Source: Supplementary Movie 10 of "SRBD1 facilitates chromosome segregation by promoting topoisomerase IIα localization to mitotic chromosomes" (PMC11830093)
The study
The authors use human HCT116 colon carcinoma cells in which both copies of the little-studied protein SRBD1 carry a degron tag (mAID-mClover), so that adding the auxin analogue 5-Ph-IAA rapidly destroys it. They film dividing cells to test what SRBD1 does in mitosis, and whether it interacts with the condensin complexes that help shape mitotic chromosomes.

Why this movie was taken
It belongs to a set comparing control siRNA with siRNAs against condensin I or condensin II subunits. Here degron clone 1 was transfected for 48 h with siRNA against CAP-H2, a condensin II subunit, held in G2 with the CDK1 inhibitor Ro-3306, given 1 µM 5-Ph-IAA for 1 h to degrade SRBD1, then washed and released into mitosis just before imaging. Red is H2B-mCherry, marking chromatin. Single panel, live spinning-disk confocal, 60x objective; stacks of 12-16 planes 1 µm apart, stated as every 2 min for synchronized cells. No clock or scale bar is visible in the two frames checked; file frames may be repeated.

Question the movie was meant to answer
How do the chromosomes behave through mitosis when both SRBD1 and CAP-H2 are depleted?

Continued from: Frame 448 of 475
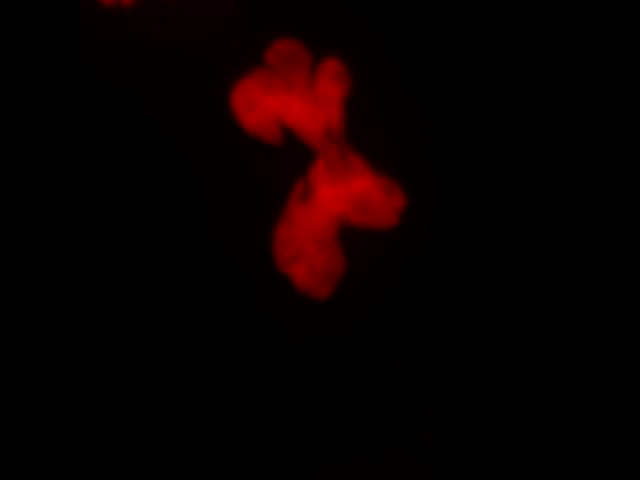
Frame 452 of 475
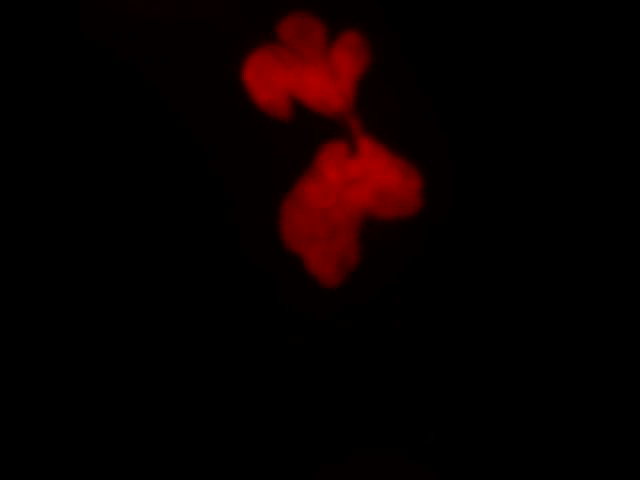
The dividing cell is drawing most of its bridging chromatin out of the division plane, so its daughter masses are now joined by a single thin strand. In one time point, about 2 min, the H2B crossing the waist falls to roughly a third, and the broad waist gives way to a dark gap. A rounded lobe now sits beside the strand on the larger mass, probably chromatin that retracted from the sheet. The two masses also move slightly farther apart. A closing cleavage furrow and elongating spindle midzone could do this together, with topoisomerase II removing some remaining links, but cutting or breakage of DNA would look the same in H2B.

Much of the sheet was therefore not permanently joined, though the remaining strand still supports incomplete separation. The larger mass rounds up and both stay smooth but lobed, fitting nuclei re-forming; a companion control cell's daughters are lobed at this stage too, so lobing alone is not a defect. The larger mass carries somewhat more H2B, but unequal segregation cannot be separated from tilt or from where the strand's chromatin retracted.

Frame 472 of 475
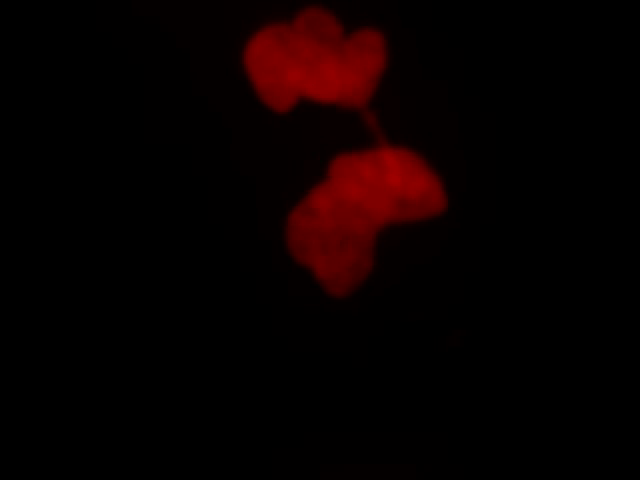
The daughters are re-forming interphase-like nuclei while one chromatin bridge still joins them. Their H2B becomes dimmer and more even as the masses broaden by nearly a tenth; the total signal barely falls, so the chromatin is mainly spreading out rather than fading. The cleft beside the strand on the larger mass fills first, and the smaller mass's lobes then partly merge, though its notch remains. Decondensation and nuclear import are probably swelling chromatin inside a new envelope. The lobes need not record uneven segregation, since the daughters of companion control cells are lobed too.

The bridge bends around a small bead of chromatin, then straightens and lengthens as the daughters edge apart, while the H2B in it falls to about a third. Tension on it probably varies with cell movement. Its survival for about 6 min suggests DNA links that topoisomerase II has not resolved. In other cells, Aurora B can delay abscission around such bridges (PMC8699595), but cytokinesis cannot be seen with H2B. After both depletion treatments, this cell exits mitosis without completing chromosome separation; whether the bridge later breaks remains unknown.

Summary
Rising CDK1 activity after Ro-3306 washout normally drives chromosome condensation, with condensins and topoisomerase II compacting and disentangling sister chromatids before the spindle separates them. Times assume 2 min per time point, each shown for six file frames. H2B stays diffuse for about 20 min. The lobed nucleus then enters probable prophase (frame 68) and forms thick rods near probable envelope breakdown (frame 92, about 30 min). Its chromosomes shift between rosette and ragged band, then tighten into a compact plate just before anaphase (frame 374), while a neighbour enters mitosis later and leaves view without visible anaphase. Probable anaphase begins at about 128 min (frame 380), roughly 95 min after breakdown, as rods give way to finer threads. The two sets part, stall for about 10 min and stay joined by sheets and strands (frame 448, about 150 min). Most bridging chromatin then leaves the division plane, yet a single strand still joins the lobed daughters as their chromatin decondenses (frame 472, just under 160 min).

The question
After both depletion treatments, chromosomes still condense into distinct rods (frames 92–272), reach a plate and separate with persistent chromatin bridges (392–472). The companion movies, one featured cell each, help. With SRBD1 intact and non-targeting siRNA, a cell passes through the same rosette, ragged band and equally narrow plate, starts anaphase about 75 min after breakdown and parts cleanly. The longer wait here is therefore only a weak hint of slow alignment; the bridges are the clear defect. With SRBD1 degraded and non-targeting siRNA, the sets never draw apart and chromatin stays one mass before being pinched. With SRBD1 degraded and another condensin II subunit, CAP-D3, depleted, they separate into two sets. CAP-H2 loss therefore more likely lessens the failure than causes it, perhaps because condensin II activity is harmful without SRBD1. That is an inference: residual CAP-H2 and SRBD1 are not measured, no CAP-H2 depletion with SRBD1 intact is shown, and partial condensin loss alone can give bridges between near-normal rods in chicken cells (PMC5868952).

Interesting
First, the sets part normally for about 4 min, then stop spreading with the middle half filled (404–434). I am confident of the stall, unsure what resists: catenanes, leftover cohesion or weak spindle pulling. Imaging kinetochores with spindle poles, and inducing extra topoisomerase II or separase activity, could separate these.

Second, a broad sheet collapses within one time point to one strand (448–452), which later thins and bends around a bead (472). Links may be resolved late, or DNA may break. I am confident of the narrowing, unsure how it happens. Staining for PICH, γH2AX and topoisomerase II, or blocking topoisomerase II during anaphase, could distinguish them.

Third, the graded outcomes suggest that SRBD1 restrains condensin II or a step it drives. This is a guess from single cells; scoring many cells over a range of CAP-H2 levels, measured in each cell, with and without SRBD1, would test it.

